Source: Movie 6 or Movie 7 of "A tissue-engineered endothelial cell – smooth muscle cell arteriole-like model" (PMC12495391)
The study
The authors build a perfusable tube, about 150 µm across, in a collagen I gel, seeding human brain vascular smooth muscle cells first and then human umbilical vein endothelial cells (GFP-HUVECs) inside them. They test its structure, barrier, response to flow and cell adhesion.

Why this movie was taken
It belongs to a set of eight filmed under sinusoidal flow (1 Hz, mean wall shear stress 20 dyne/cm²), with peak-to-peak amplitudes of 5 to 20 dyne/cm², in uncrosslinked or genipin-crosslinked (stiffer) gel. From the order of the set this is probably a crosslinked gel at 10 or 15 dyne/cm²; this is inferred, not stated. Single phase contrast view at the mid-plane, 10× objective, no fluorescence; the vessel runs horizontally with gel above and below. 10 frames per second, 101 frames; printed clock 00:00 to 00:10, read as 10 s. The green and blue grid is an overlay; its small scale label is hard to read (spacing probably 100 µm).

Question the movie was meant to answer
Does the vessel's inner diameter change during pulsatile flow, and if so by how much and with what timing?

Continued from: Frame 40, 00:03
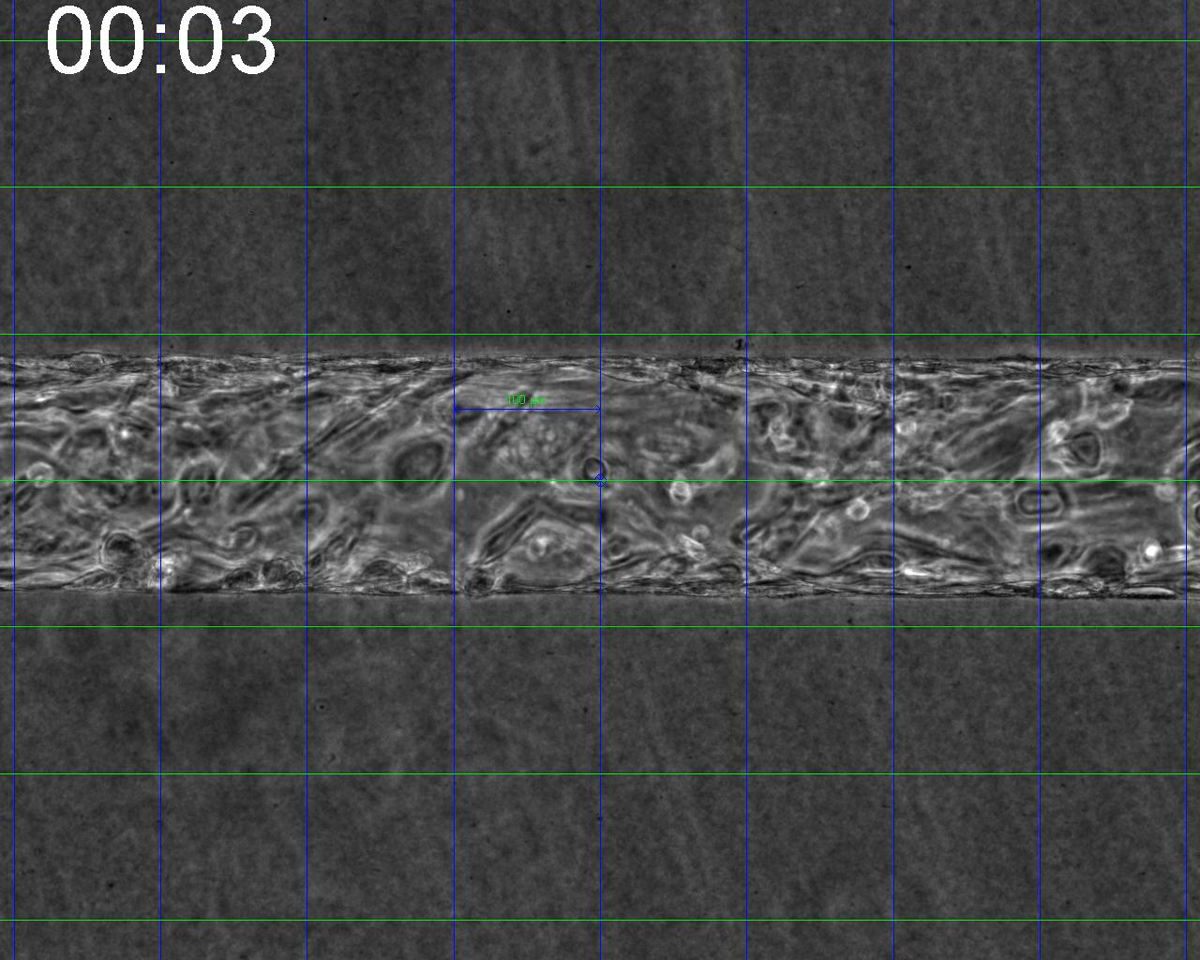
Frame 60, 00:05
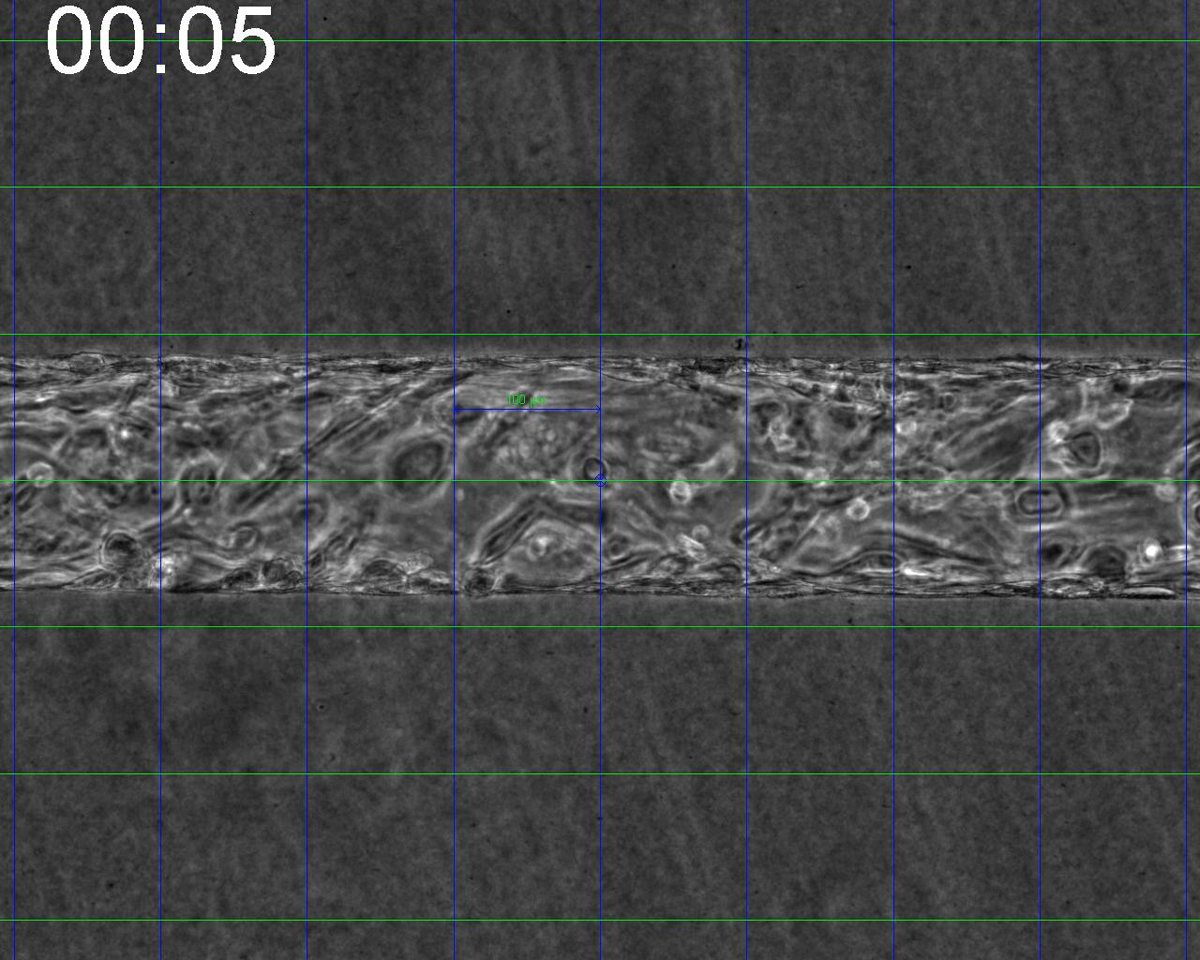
The vessel goes through two more beats, widening and recoiling by about 1 µm each time, and its mean width stays within about 0.1 µm of where it was. In other work, collagen gels often creep under repeated load as fibres slip, so an unchanged resting width after about six seconds suggests the wall is loaded too lightly, or the matrix is too well fixed, for measurable creep. Genipin crosslinks would do the latter.

The smooth muscle therefore experiences about 0.6% cyclic stretch around the tube, and less than 0.1% along it, well below the 5 to 10% used on cultured aortic endothelial and smooth muscle cells (PMC8698250, PMC7295630). The bright rounded cell has now shifted about 1.6 µm relative to the wall, in one direction and with no reversal, so its net movement is separate from the beat. Nothing is seen moving through the lumen, so the movie confirms a 1 Hz mechanical load on the wall but does not measure the flow.

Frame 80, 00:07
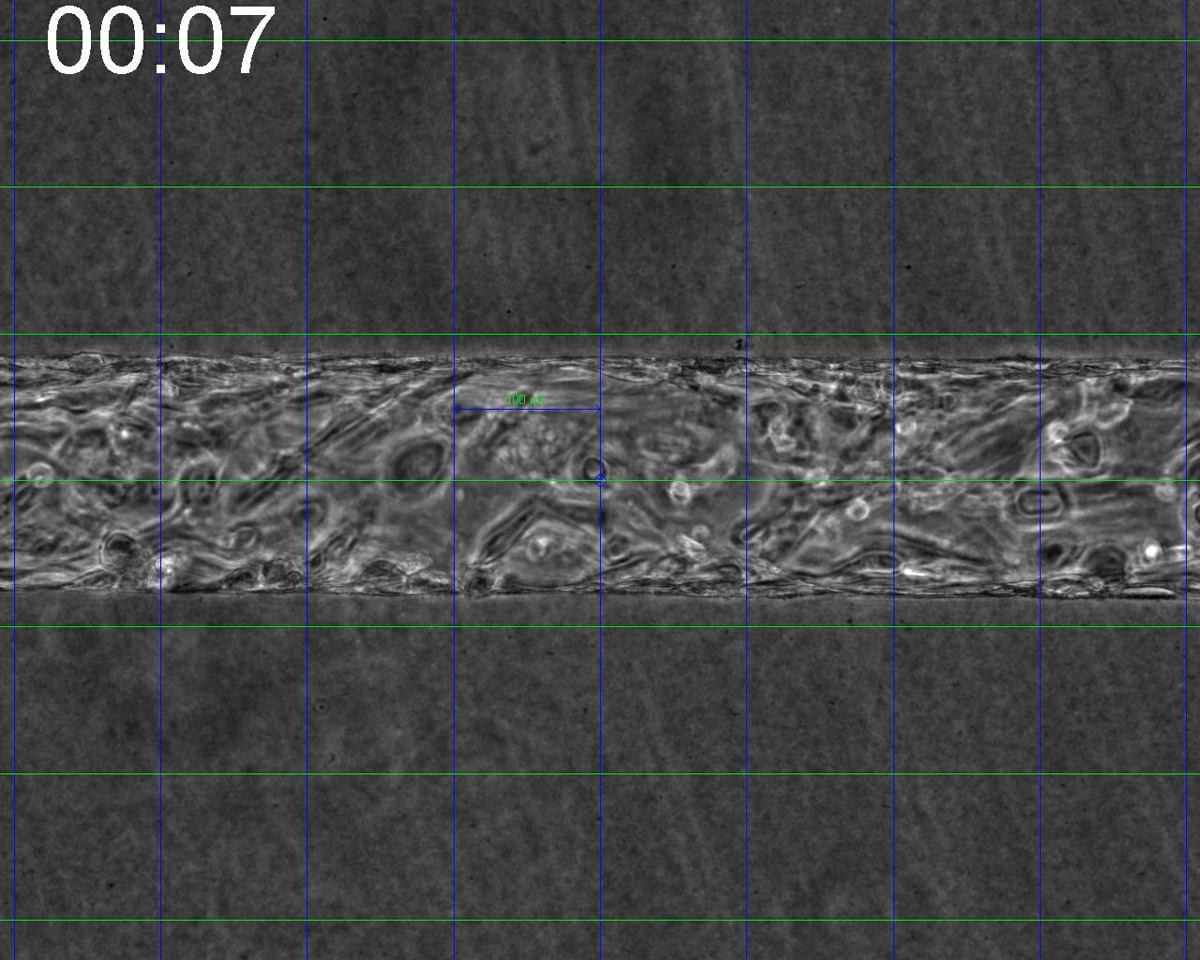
The vessel continues to beat with the same rhythm, about two more cycles of roughly 0.9 to 1.0 µm in diameter, and without lasting change in calibre. Widening still comes before the axial slide by about 0.2 s. Such steadiness over nearly eight seconds is what an elastic wall would give under constant forcing; neither slow dilation nor cell loss is apparent.

The bright rounded cell has crept a little over 2 µm from its starting place, about 0.3 µm per second, and its neighbours show a much smaller shift the same way. That is fast for crawling by an endothelial cell, so passive slipping or reshaping of a poorly spread cell is more likely, but this is a guess. It stays attached throughout.

The cells on the parts of the tube facing toward and away from the objective keep the same sharpness and phase halos. This argues against a large bulge in those directions, but only weakly, since a 10× objective tolerates several micrometres of focal movement. A small, passive wall movement need not mean unresponsive cells: endothelial calcium and nitric oxide signals would be invisible here without a reporter.

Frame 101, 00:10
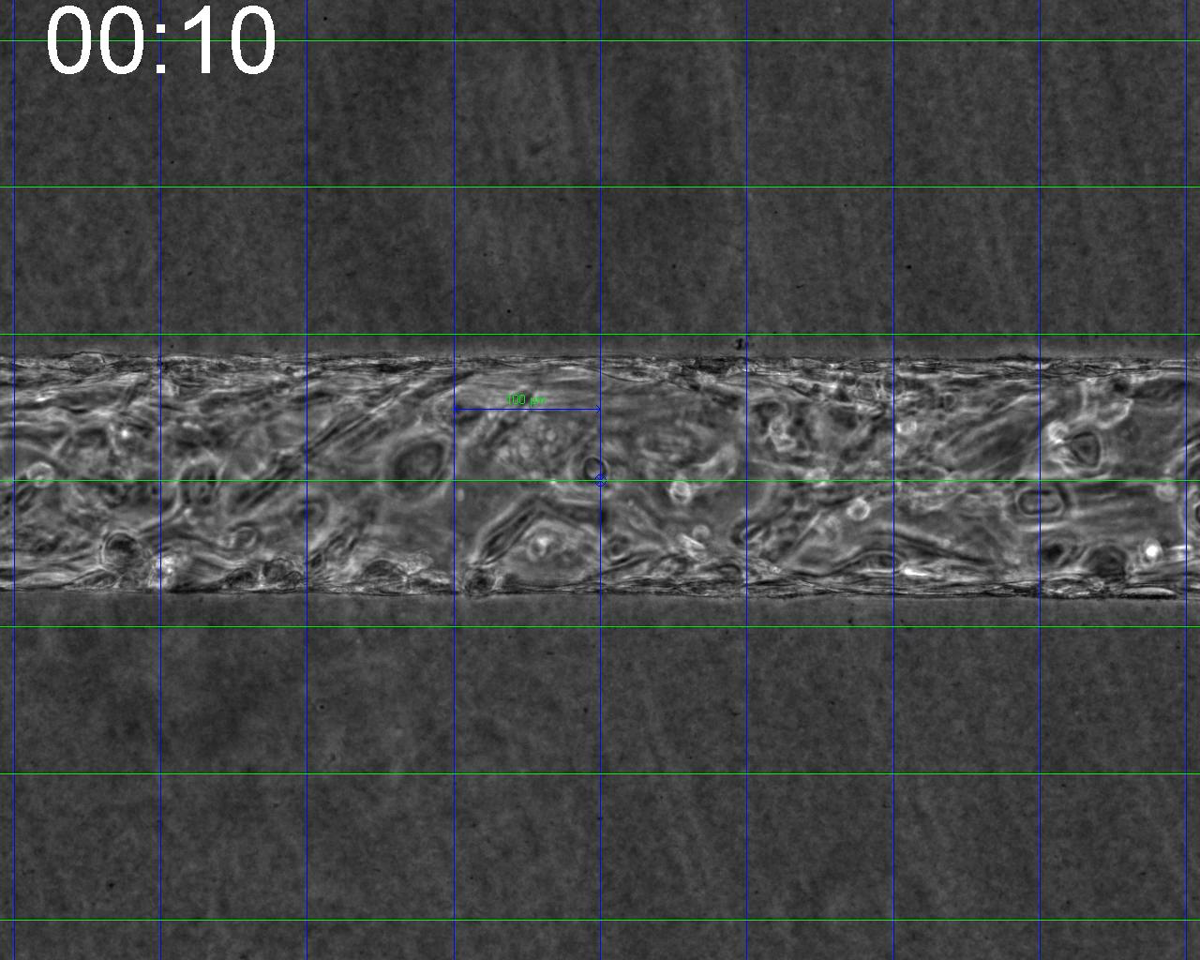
The vessel ends the recording still beating: two more cycles widen and narrow it by about 1.0 to 1.2 µm, roughly 0.6 to 0.7% of the diameter, with no drift in calibre. The movie's answer is therefore a small but regular pulsation at 1 Hz, widest about 0.2 s before the wall's furthest axial point. Its delay behind the flow cannot be read, because no flow or pressure trace is shown. The bright rounded cell finishes about 2.6 µm from where it began, while most other cells keep their places.

The pulsation is somewhat smaller than in living brain arterioles, where the heartbeat changes mouse cortical arteriole diameter by 1 to 4% (PMC7308311). Mouse pial arteries can also show slower oscillations at 0.1 to 0.3 Hz (PMC9941497). Ten seconds spans one to three such cycles, and the beat-averaged width here varies only by about 0.1 µm, so this muscle probably lacks strong rhythmic tone, or the stiff gel resists its pull. A vasoconstrictor could help separate these.

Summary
This engineered arteriole holds endothelial and smooth muscle cells in a continuous tube, with collagen sharing the pressure load. At 1 Hz, any diameter change should be largely passive; the movie cannot measure muscle tone.

From 00:00 to 00:10 the vessel, about 165 µm across its outer borders if the grid is 100 µm, stayed open and beat about ten times. In each beat its walls moved apart and back by about 1 µm, and the whole tube with the nearby gel slid about 1.2 µm along its axis and returned. Both movements persisted to the end. The flicker of the bright cell in the kymograph fades after about 7 s because that cell gradually shifts off the sampled line, not because the beat stops. The mean width did not drift and no cell was seen to detach. The bright rounded cell crept about 2.6 µm relative to the wall, while most others kept their places.

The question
Largely answered. The outer diameter swings by about 1.06 µm peak to peak, near 0.6%, in every 1 Hz cycle; the first beat is larger, about 1.3 µm. The two walls move in opposite directions by nearly equal amounts, about 0.5 and 0.6 µm, so this is dilation rather than sideways motion. The inner faces move about as far, giving probably 0.7% in inner diameter, though layered cells blur that edge. The diameter is widest about 0.2 s before the furthest axial point. Its phase lag behind flow or pressure cannot be given without a flow trace.

The paper's other movies give scale. What looks like the same vessel swings by about 0.64, 0.75, 1.06 (this movie) and 1.28 µm in file order, which fits rising flow amplitude and makes this probably the third step, 15 dyne/cm². A different, wider vessel, presumably in uncrosslinked gel, swings by 25 to 30 µm, about 10% or more. Stiffened gel is thus the likely main limit here, although vessel and loading also differ.

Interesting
1. Vessel and gel slide axially together at 1 Hz, about a fifth of a cycle behind the widening. The movement is certain; its cause is not. The slide is largest at the wall and still about 60 to 85% as large over 200 µm into the gel, so a broad displacement of gel or device probably contributes, with fluid drag or pressure on the gel's ends as other candidates. A fixed mark on the device and a pressure record would separate these.

2. The wall is stretched about 0.6% around its circumference but less than 0.1% along its length, so the smooth muscle is mostly carried along while the endothelium feels changing shear. I am fairly sure of the small strain, less sure of what each cell layer receives. Confocal strain mapping in both gels would test it.

3. One rounded cell creeps at about 0.3 µm per second, steadily and one way, while other rounded bodies stay fixed. It could be slipping in the flow or changing shape; its identity and health are guesses. Many elongated cells lie obliquely and could be smooth muscle that has not wrapped circumferentially. GFP with a smooth muscle marker, a viability dye and a recording with the flow reversed would help.

